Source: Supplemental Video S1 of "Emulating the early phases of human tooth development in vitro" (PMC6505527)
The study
The authors isolate dental pulp cells from extracted adult human wisdom teeth, expand them as monolayers, and then move them to scaffold-free culture to build a laboratory model of early tooth formation. They also study gene expression, small-molecule inhibitors and co-culture with gingival keratinocytes in this model.

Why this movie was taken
It is part of the basic description of the culture method. Pulp cells (passage 2-8) are seeded as a single-cell suspension, 0.2 ml at one million cells per ml, in DMEM with 10% FCS in a flat-bottom 96-well plate whose ultra-low attachment hydrogel coating minimises attachment to the plastic. The movie appears to show one such well, without inhibitors or keratinocytes, though its caption does not state the conditions. It is a single greyscale panel of apparently unlabelled cells in transmitted light; no marker is described. No clock or scale bar is visible in the frames supplied, and the frame interval and total duration are not stated.

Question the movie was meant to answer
How do the distribution and arrangement of human dental pulp cells change over time, if at all, when they cannot attach to the culture surface?

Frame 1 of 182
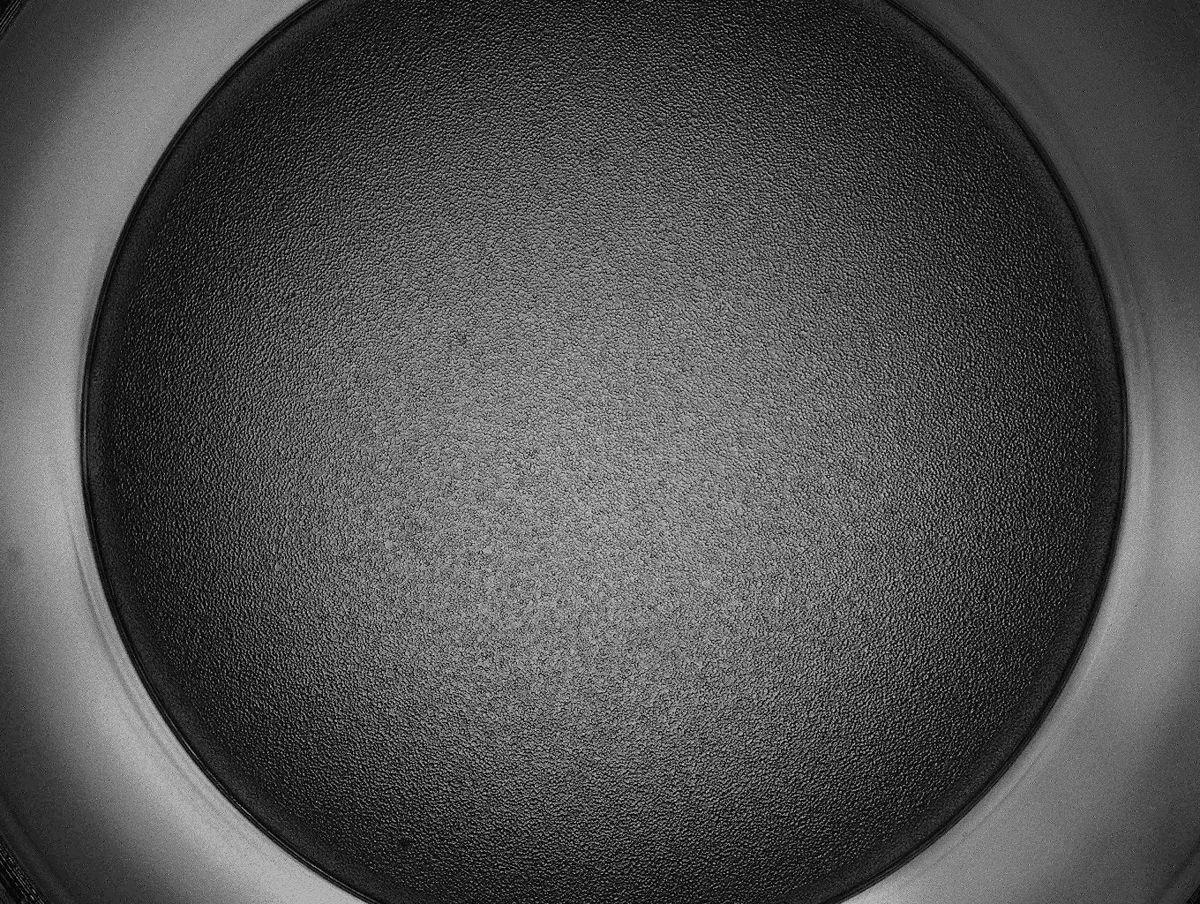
Human dental pulp cells are neural-crest-derived mesenchymal cells that, in a dish or in the pulp, normally spread on matrix through integrins and pull on it with actomyosin. Here the hydrogel coating offers them little to grip, and enzymatic detachment has probably just stripped away much of their matrix and some surface receptors. The partners left to them are each other, through cadherins, and whatever fibronectin or collagen they secrete or take from the serum. In developing teeth, mesenchyme condenses beneath the dental epithelium before pulp and odontoblasts form; the experiment asks whether adult pulp cells, denied a substrate, will gather in a comparable way.

At this point the cells have settled but show no large-scale organisation. They cover the whole well floor to its wall as a fine, even grain of rounded, closely packed bodies, with no bare patches, cords or clumps of any size. That fits the seeding: about 200,000 cells of roughly 15 µm would just about tile a 96-well floor, so nearly every cell should already touch neighbours. Whether those contacts are adhesive yet cannot be told from a still, unlabelled image. If adhesion and contractility develop, this unanchored layer should be free to tear or draw inward.

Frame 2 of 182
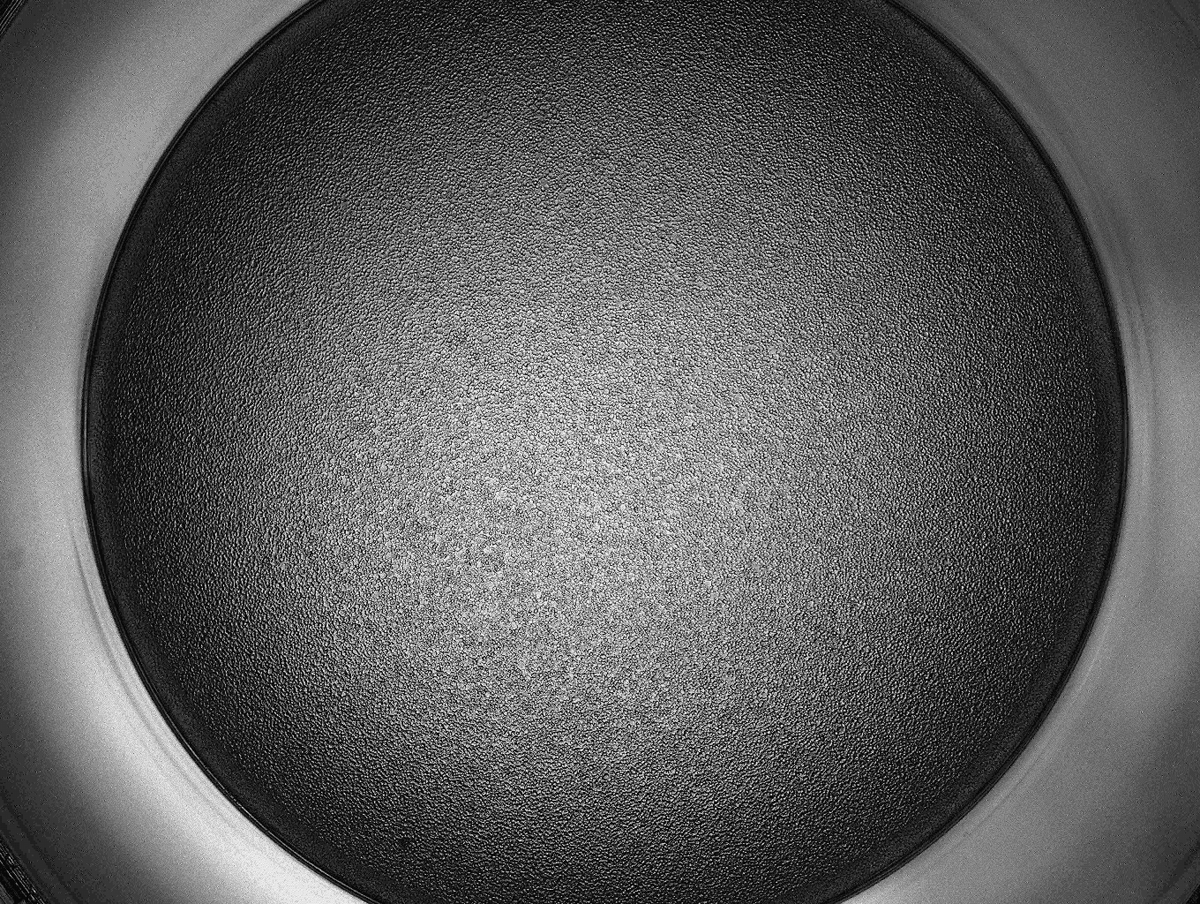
The pulp cells have not visibly reorganised. They still carpet the floor up to the well wall, with no gaps, cords or clumps, and no edge has drawn inward. Individual cell bodies look crisper and slightly coarser near the centre, but the whole field has also brightened, so a focus or lighting change explains this at least as well as rounding or first pairings between neighbours.

With cells this crowded, lack of contact is probably not what holds them back. In suspended mouse fibroblasts, trypsin destroys surface N-cadherin, which is then remade over hours, and loose aggregates form before they compact (PMC7787963). Fibroblasts also need to assemble fibronectin into fibrils for fibronectin-driven self-assembly (PMC3792918). The pulp cells are probably in a similar early phase of rebuilding adhesion, though nothing here shows it directly. The continuous layer at least gives no sign yet of a net pull across many cells.

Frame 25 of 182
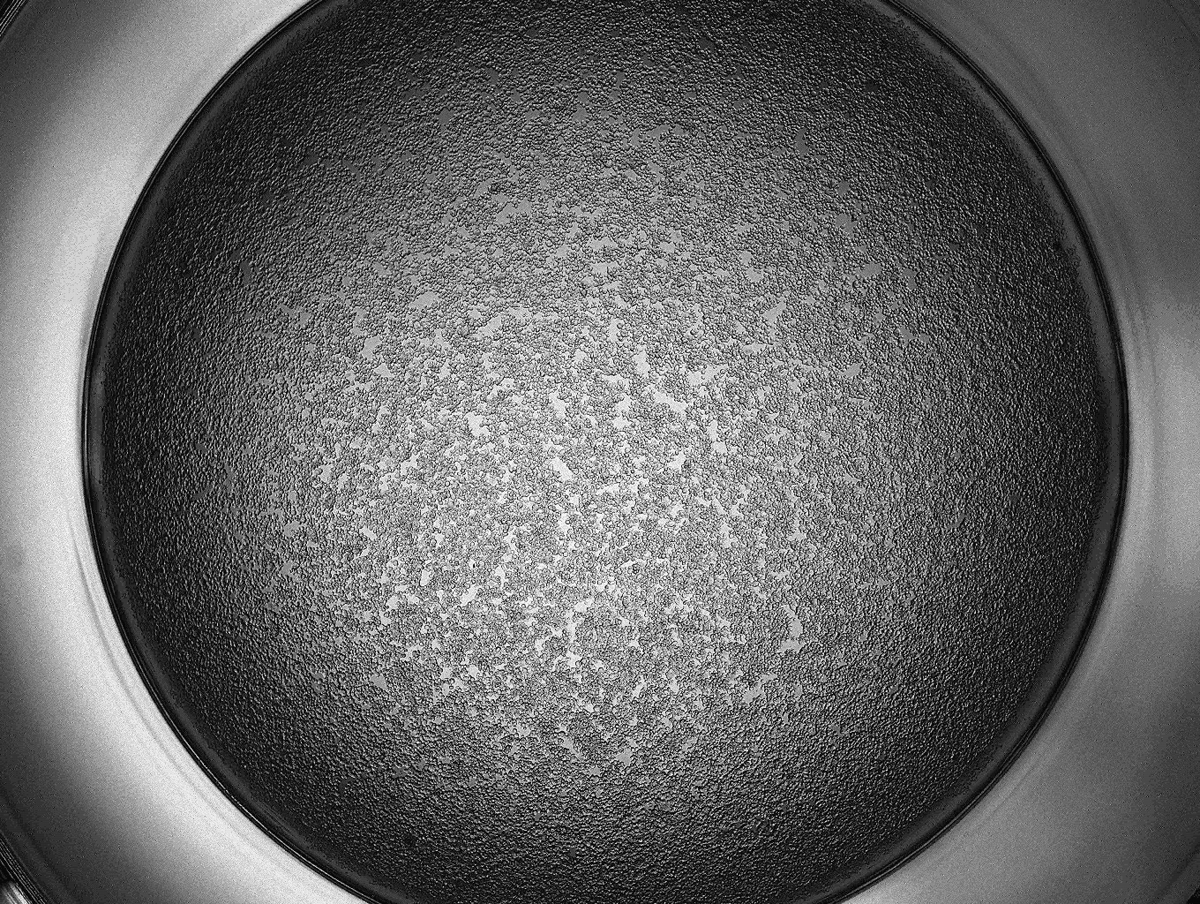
The pulp cells have begun to adhere and draw together, so the continuous layer is opening into a porous, still-connected sheet while its outer edge starts to creep off the wall. Pinholes appear early in the central region, then gradually widen and merge into irregular clear patches several cells across, while the cells between them gather into coarser, clumped groups. Several gaps persist and grow in place, which fits neighbours pulling together better than loose cells drifting past.

Probably new cadherin and integrin–fibronectin links now transmit actomyosin tension, and because the hydrogel offers little resistance, the layer separates where contacts are weakest. Closer packing, or cells climbing onto one another, would free floor area without cell loss; some death cannot be excluded, but no obvious debris accumulates.

The gaps are scattered without a common direction, and the central region does not shift as a whole. The outermost cells, however, withdraw from a ring just inside the wall, clearing about 2–4% of the well's radius, and the outer band behind them moves inward, fastest on one side. Tension may therefore already act along the rim, although cells sliding down a sloping wall base could contribute. The outer zone otherwise looks more intact, perhaps because it is denser, though its darker illumination may hide small holes.

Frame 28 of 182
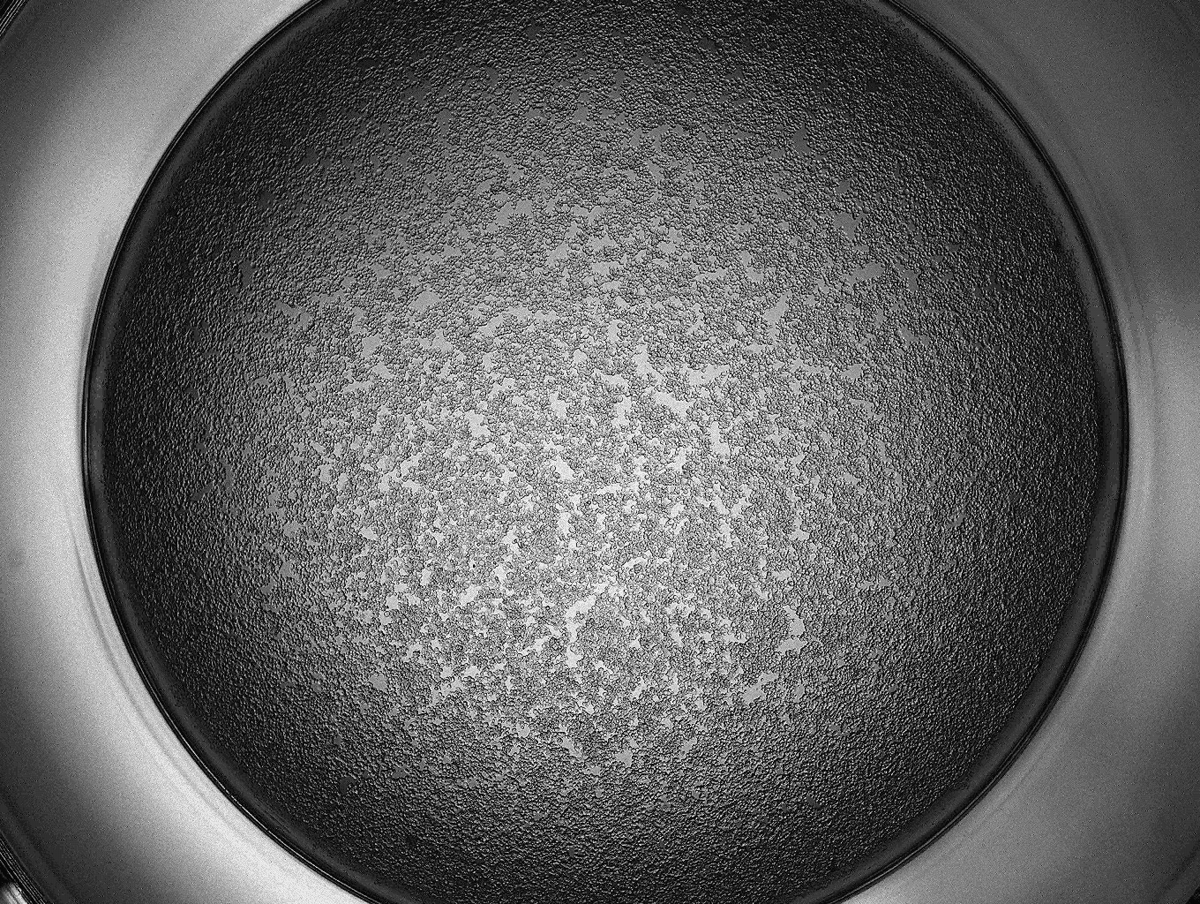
The pulp-cell sheet keeps opening slowly by the same local process: cells draw closer to their neighbours, and established gaps lengthen or broaden. Several central gaps keep their positions and outlines while extending into short, branched clefts, and a few neighbouring ones now nearly join as the strands of cells between them thin. That persistence suggests the cells around each gap already hold together. Adhesion probably passes actomyosin tension along these strands, so separation continues at existing weak points, although cells crawling over one another could also widen the gaps.

Small clefts also show, and slightly lengthen, in the dimmer zone between the centre and the wall. The outer layer is therefore loosening too, which supports the earlier caution that its intact look was partly poor illumination. At the same time its edge keeps creeping inward, and the outer band moves at nearly twice its earlier pace. On the side where it moves fastest, the cells have cleared almost the whole ring at the foot of the wall. The centre of the sheet still does not shift, so the outer band is shortening on its own: peripheral contraction has begun while the interior is only tearing open locally.

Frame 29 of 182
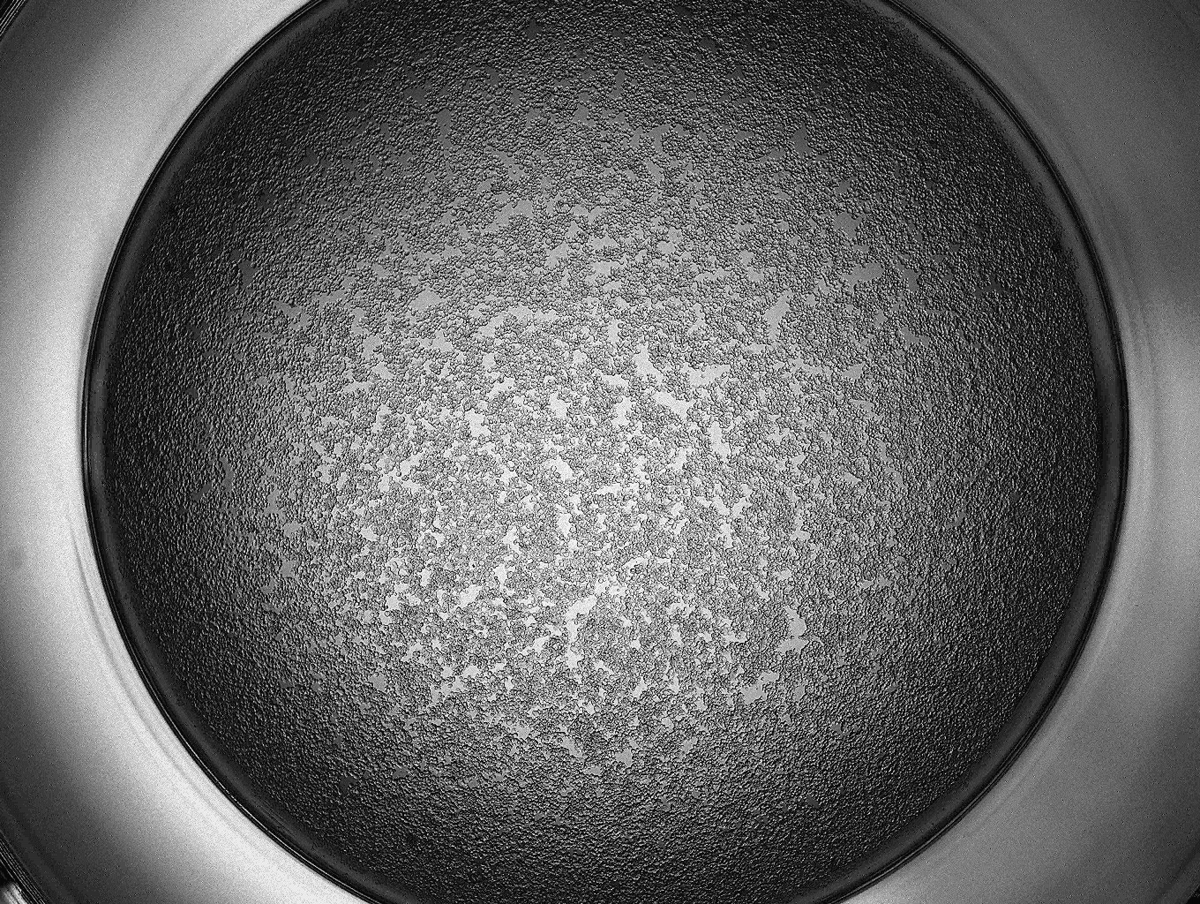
The pulp-cell sheet did not visibly reorganise over this single frame step. Nearly every gap, from the central branched clefts to the paired slits in the dim outer zone, keeps its position and outline. A few edges look slightly broader, but this is barely beyond the variation between neighbouring frames. The strands between gaps remain continuous, and the outer band continues its slow inward creep by much less than a cell's width, while the centre stays where it was.

This stability suggests that the cells bordering each gap are held by their neighbours, since freely drifting cells would be expected to scatter into the clear patches. It also means the layer is not tearing suddenly. Opening is gradual, as expected if cells slowly strengthen contacts and shift past one another while actomyosin tension builds, although unlabelled images cannot separate contraction from crawling. The interior appears balanced for now, but the edge is not: it keeps giving way inward at nearly the same pace as just before.

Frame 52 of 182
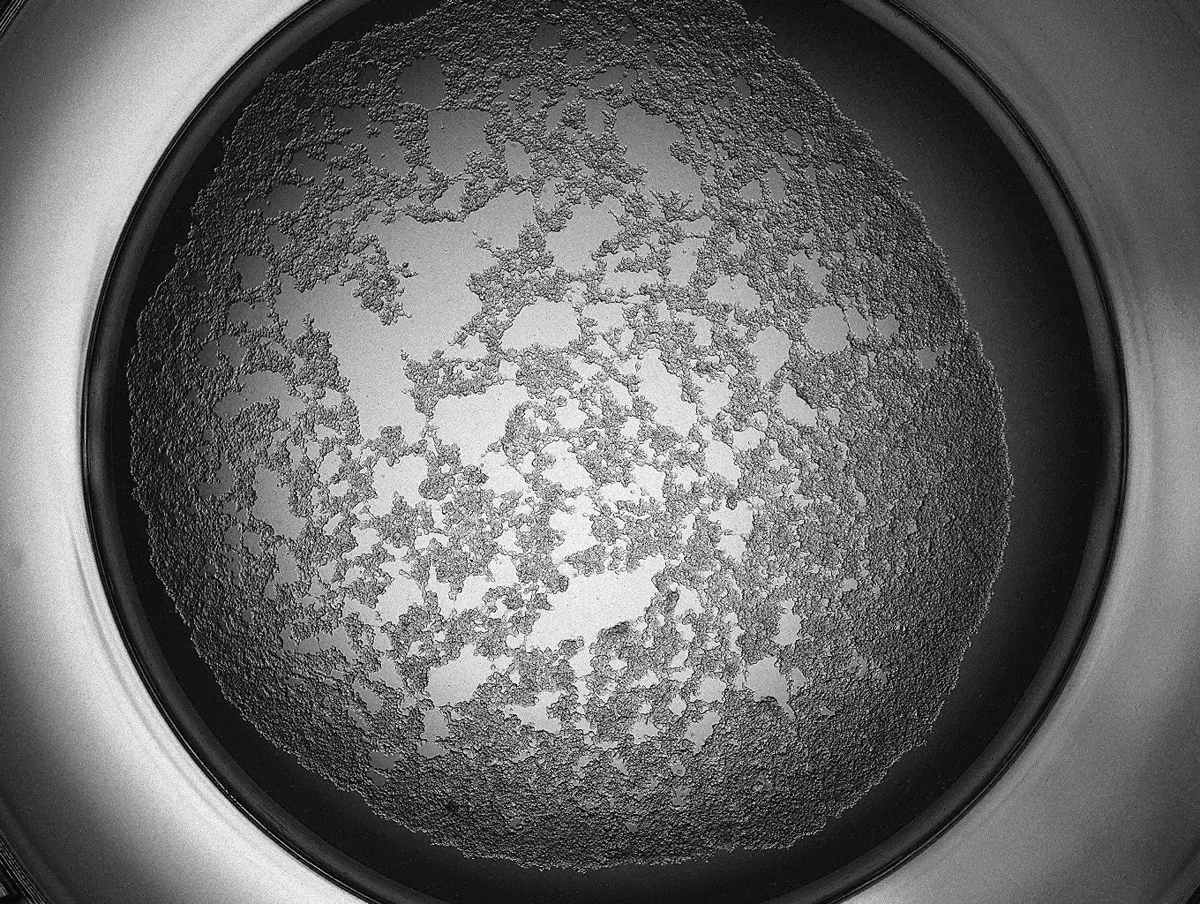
The pulp cells now contract as one tissue: the slow creep at the edge grows into a well-wide retreat that bares the floor. A crescent of empty floor opens first on the side where the creep was already fastest, then extends around the visible circumference, leaving almost no stragglers, so cells at the edge hold their neighbours more firmly than the coating. Retraction stays lopsided, perhaps from uneven release or some drift of the freed sheet.

Inside, the gaps grow for most of this time while the rim closes in. Passive gathering should narrow them, so the cells must be compacting within the strands, probably through actomyosin tension, tighter adhesion and piling up. Thin bridges give way, gaps fuse, some gap borders become rounder, and a clump is left almost stranded in the largest opening. In the last few frames the two sides part ways: gaps begin to narrow on the side that has retreated furthest but go on widening on the side still close to the wall. That fits a sheet whose holes are stretched where its edge is held and relax where its edge is free.

The peripheral band remains more continuous even though its holes are now visible, so its intactness was partly real, perhaps reflecting denser cells.

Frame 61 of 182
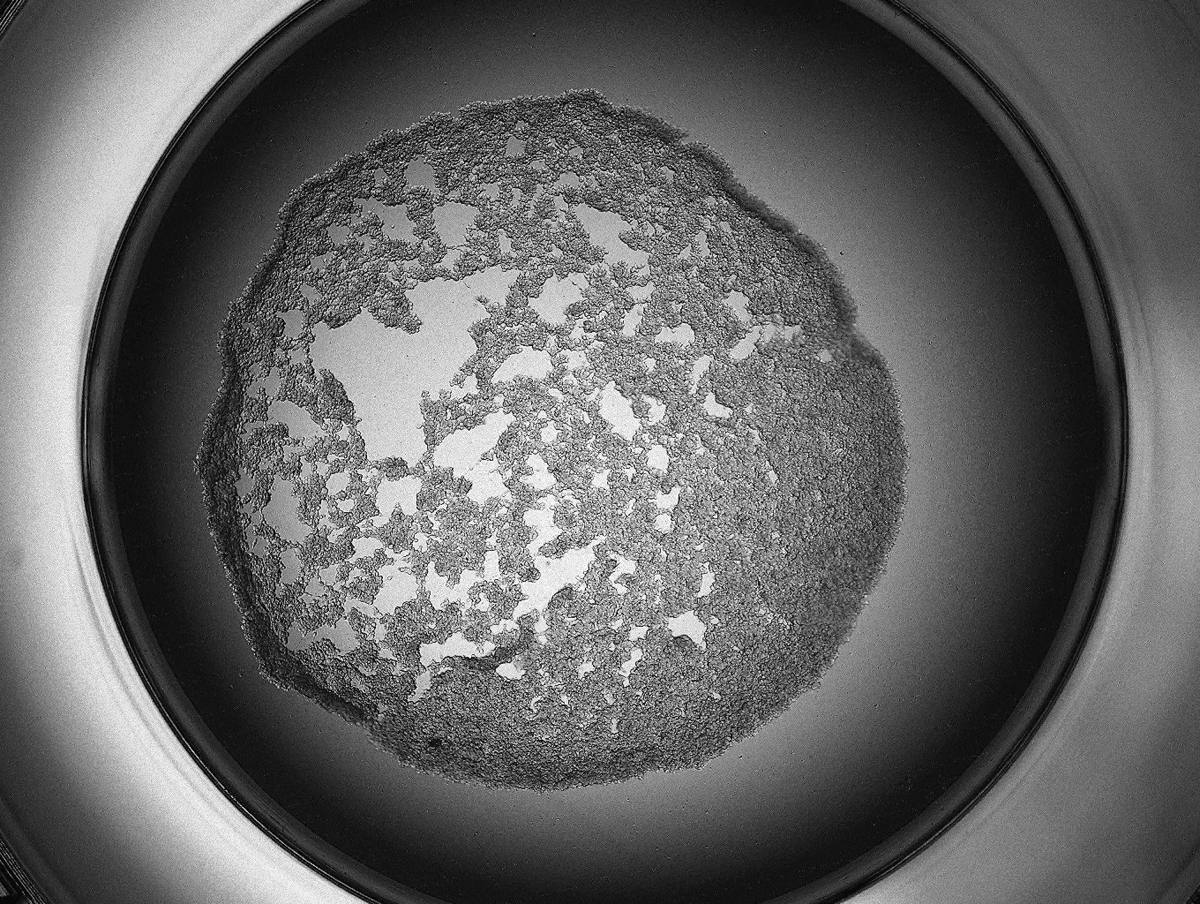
The pulp-cell sheet is now shrinking as a coherent tissue and closing many of its own holes. It loses roughly a third of its footprint, while gaps on the side that has been retracting longest narrow to slits or disappear. Earlier, compaction within the strands opened gaps; now whole-sheet contraction outpaces it, consistent with actomyosin tension passing through stronger cell–cell and cell–matrix links.

The opposite margin barely moves at first, then retreats abruptly within about one frame step before almost pausing, so it was probably held by weak residual adhesion until tension overcame it. The earlier separation from the wall therefore did not mean the sheet was free of the floor. Gaps near this late-releasing side remain larger, perhaps because they were kept stretched or had fewer cells.

The stranded clump rejoins the border of the largest opening. The rim darkens and thickens in places, with a notch and an internal ridge, suggesting that cells are piling up or the edge is curling: the flat layer is beginning to become three-dimensional.

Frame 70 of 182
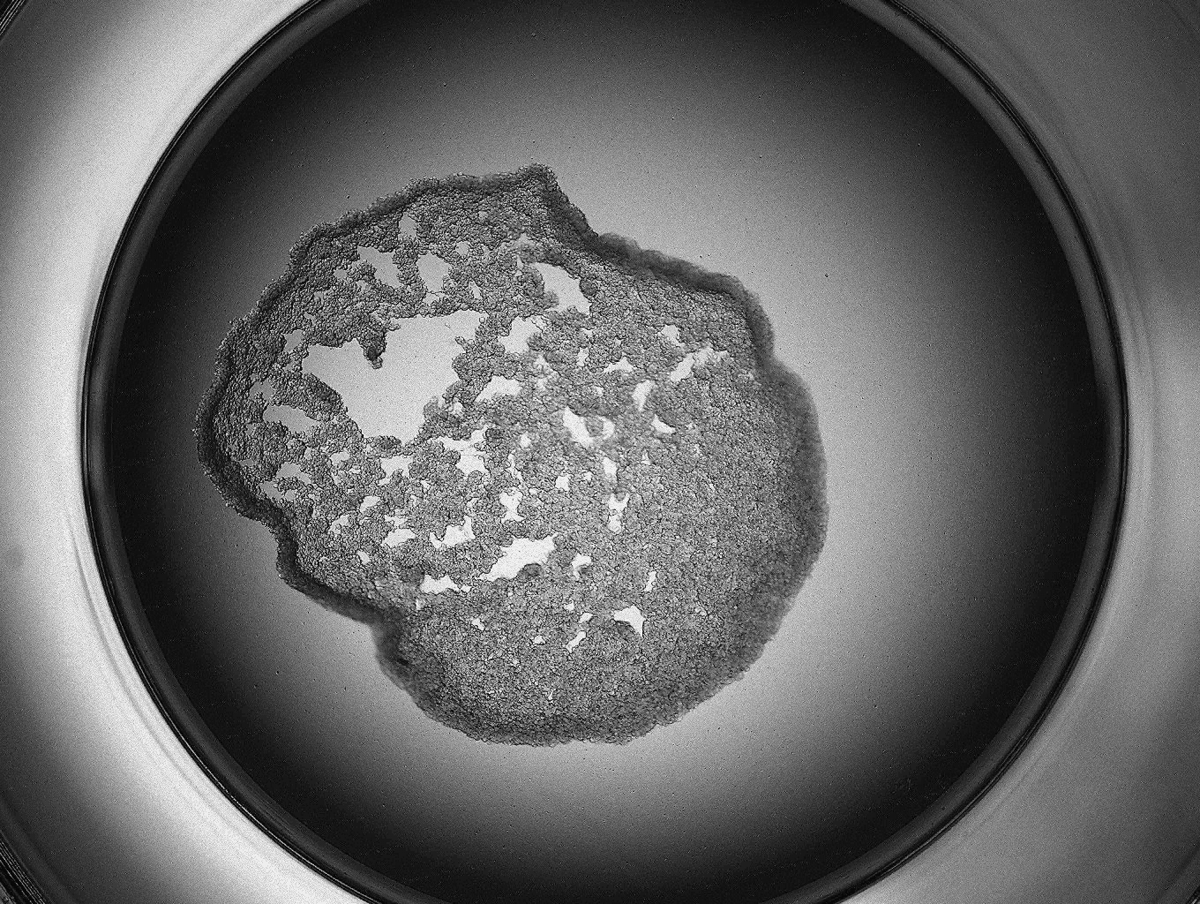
The pulp-cell sheet keeps contracting as one tissue, losing roughly another third of its footprint, and its edge is becoming a thick rim. A dark, smooth band now follows nearly the whole margin, where before it was patchy. Cells at the free edge have neighbours on one side only, so tension probably draws them inward and makes them pile up or roll over the sheet. Unlabelled images from above cannot separate these two.

Shrinkage slows, to a little over half its earlier pace by the end, and it is uneven. Most of the margin retreats, while the most outlying part of the side that released late stays almost in place, so residual adhesion may still hold it, though drift of the whole sheet could look similar. The outline buckles into lobes, notches and a pointed corner instead of rounding up, which suggests that local tension or stiffness differs along the rim.

The gaps mostly narrow or close, now including many near the late-releasing side. The largest persists but shrinks, with a clump of cells bulging into it from its border.

